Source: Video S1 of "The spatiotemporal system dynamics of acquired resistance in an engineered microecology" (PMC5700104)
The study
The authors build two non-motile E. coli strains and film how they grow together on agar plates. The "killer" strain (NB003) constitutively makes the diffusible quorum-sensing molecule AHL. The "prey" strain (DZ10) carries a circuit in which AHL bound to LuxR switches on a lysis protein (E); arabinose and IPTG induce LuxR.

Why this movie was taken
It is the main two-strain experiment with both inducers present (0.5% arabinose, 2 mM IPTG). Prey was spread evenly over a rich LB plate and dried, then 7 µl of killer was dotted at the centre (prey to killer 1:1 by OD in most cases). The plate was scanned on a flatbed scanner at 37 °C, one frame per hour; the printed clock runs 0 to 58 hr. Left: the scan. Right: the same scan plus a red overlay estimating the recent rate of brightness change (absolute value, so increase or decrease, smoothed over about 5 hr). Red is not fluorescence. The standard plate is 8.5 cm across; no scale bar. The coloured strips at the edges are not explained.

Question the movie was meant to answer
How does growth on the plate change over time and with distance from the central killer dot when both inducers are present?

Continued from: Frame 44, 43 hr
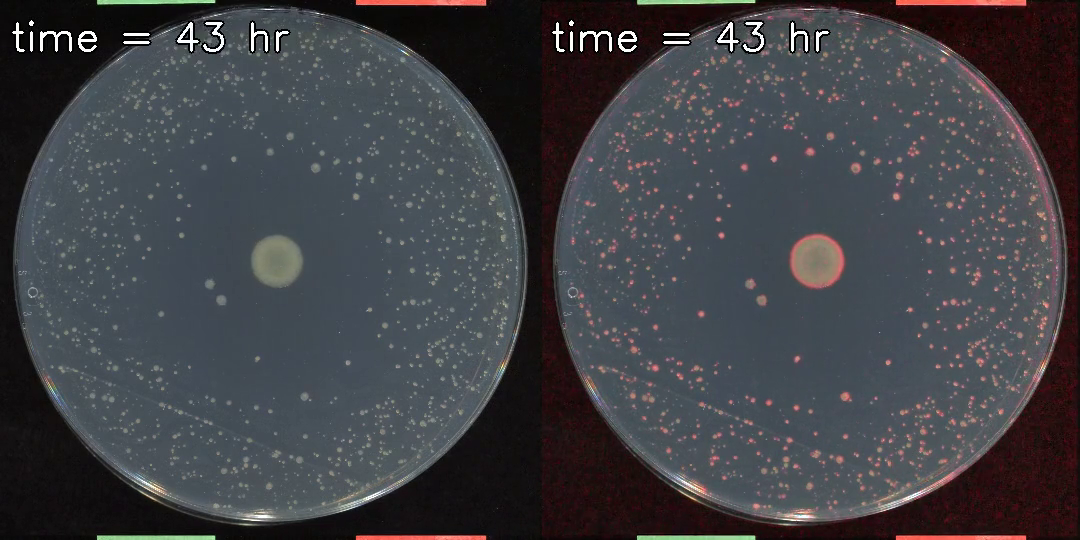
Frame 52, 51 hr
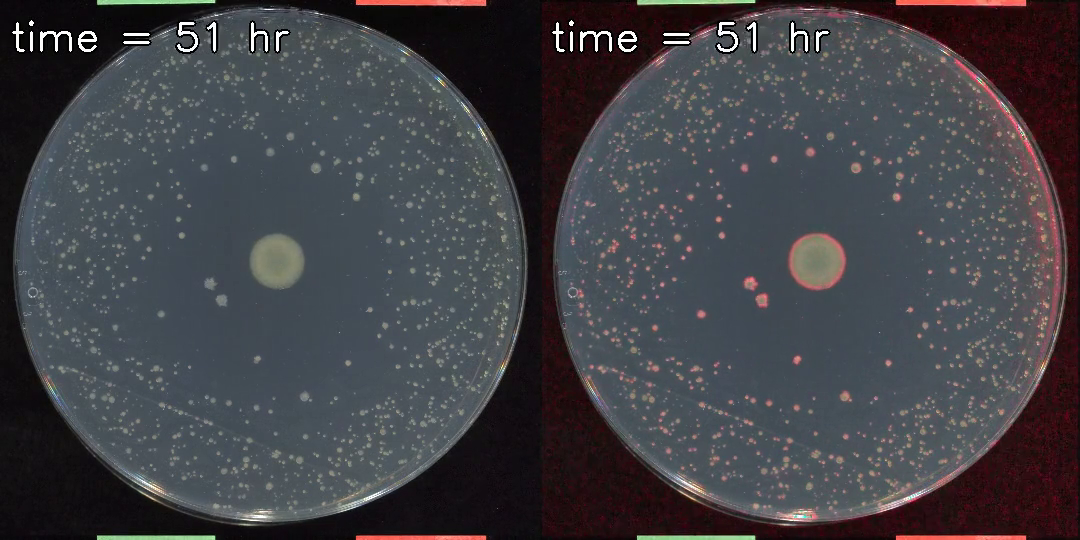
The two resistant colonies nearest the killer are growing again, now from discrete points on their edges. The pair about 1.2 cm away began to stir by 43 hr; its rim activity climbs through this interval and pushes out lobes that give both a scalloped outline, widening each from about 1.9 to 2.2 mm by 51 hr. Their agar therefore still feeds growth, so simple local exhaustion does not explain the earlier pause. Lobes suggest that a few edge lineages gained an advantage, probably new mutants with better AHL resistance or late-phase growth. If it is resistance, the founders were only partly resistant. Uneven nutrient access could also shape the lobes.

Many crowded outer colonies quiet further, while several bordering or inside the suppressed zone stay active, supporting local competition. The interior remains almost empty, so sensitive prey show no recovery.

The change along the wall broadens inward, but shifting glare there favours drying agar over lawn growth. The killer colony again widens about half a millimetre through rim growth.

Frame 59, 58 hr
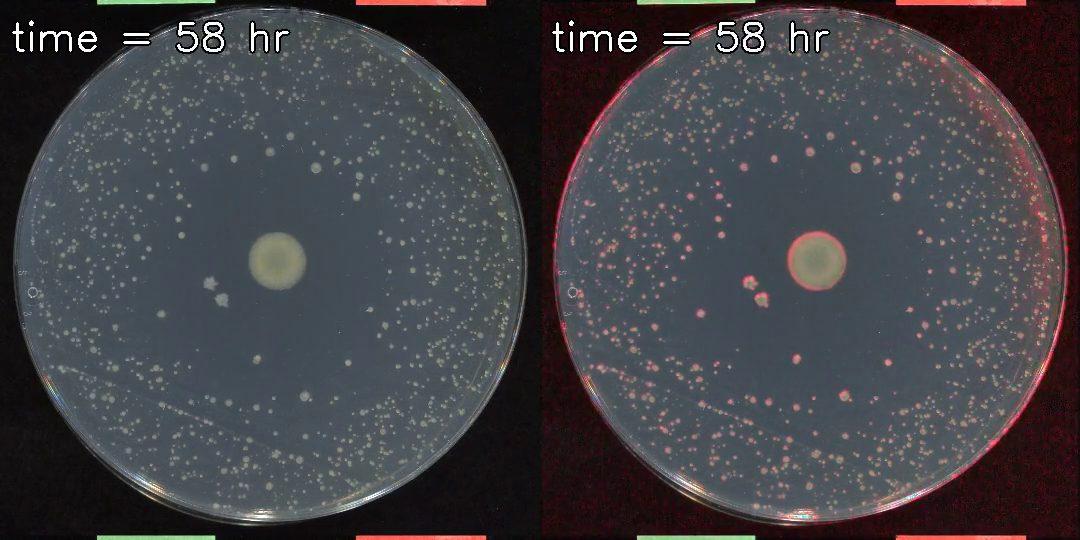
Growth now comes mainly from colony edges, while the empty zone set up by AHL persists. The two resistant colonies about 1.2 cm from the killer keep extending lobes and reach nearly 2.5 mm by 58 hr. The same edge lineages therefore seem to keep their advantage, which fits new mutants, although uneven nutrient access remains possible. Few colonies appear, and crowded outer ones change little.

The killer colony widens by roughly another 0.4 mm. Its rim signal becomes lopsided, but a slight shift of the plate or agar could cause that, and the signal now along the opposite wall reaches the plastic, so it is not clear evidence of lawn growth.

Overall, prey close to the killer never form a visible lawn, and those beyond about 2 cm grow and then stall. Escapees, probably lysis-circuit mutants, end at about 30 per square centimetre near the wall and about 2 near the killer. Induced prey without killer or AHL also stall and form colonies at about 30 per square centimetre everywhere (Video S3). The killer therefore probably accounts for the empty interior and its scarce colonies, but not for the stall and escape themselves. Sensitive prey in the interior are probably dead or still restrained, though turbidity cannot distinguish these.

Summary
Killer cells make AHL, which should diffuse outward. In induced prey it binds LuxR and switches on the lysis protein E. Neither strain swims, so the pattern comes from local growth, death and diffusion. The killer dot becomes visible by 5 hr as a disc about 6 mm across, then thickens. By 10 hr, prey have formed a faint lawn beyond about 2 cm, while those closer show no detectable growth. The lawn's haze stops rising from the inside out, at about 9 to 10 hr near 2 cm and 12 to 13 hr at the wall, without obvious clearing; the rate overlay fades some two to four hours later because it averages past hours. AHL probably makes the lawn thinner and earlier to stop near the killer. The stall itself also occurs in the induced plate without killer or AHL (Video S3), so the induced prey circuit, perhaps through basal E or its burden, probably limits growth on its own. Discrete colonies, probably prey with broken circuits, first appear around 12 to 14 hr, number about five hundred by 27 hr, and have mostly appeared by 32 hr. Later growth is concentrated at colony edges. The killer colony reaches about 9.3 mm by 58 hr, while the zone around it stays almost empty.

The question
Growth depends on both distance and time. Close to the killer, prey never form a visible lawn. Beyond about 2 cm they grow from about 8 hr and stall by about 13 hr, the outermost last, leaving a haze that thickens with distance from the killer. Isolated colonies then take over as the main prey growth, at about 30 per square centimetre near the wall and about 2 within 1.8 cm of the killer (58 hr). Only the killer grows substantially at the centre. The paper's induced controls separate two causes. AHL dotted without killer reproduces the empty centre (Video S2), and without AHL or killer the lawn and colonies are even from centre to wall (Video S3). AHL thus explains the spatial pattern, while the stall and the colonies need no AHL. AHL is not measured and turbidity cannot separate living from dead cells. The lawn is only 1 to 4 grey levels above clear agar, and single plates differ in inoculum and start time.

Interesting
1. Escape colonies reach the same density near the wall as in the AHL-free plate but are over ten times sparser within 1.8 cm of the killer. Fewer divisions there could have produced fewer mutants, or high AHL could kill partly resistant clones. I am confident of the pattern and moderately confident that these are mutants. Restreak colonies from several distances with inducers, with and without AHL, confirm strain identity and sequence the circuit.

2. The two colonies about 1.2 cm from the killer go nearly quiet, then grow lobes from about 43 to 58 hr. New edge mutants with better AHL resistance or late growth could explain this, but so could uneven nutrients; my confidence is low to moderate. Sample lobes and centres separately, sequence them and compete them with and without AHL.

3. Induced prey stall and keep their haze even without AHL, while colonies grow through the lawn, so nutrients are not fully exhausted. Leaky E may balance division, as proposed for another gene E circuit in which lysis did not need LuxR (PMC2912849), or the burden of induction may halt cells, or the haze may be dead cells. I am confident of the stall but unsure of its cause. Compare live/dead counts over time in prey given each inducer alone and in prey carrying an inactive E.

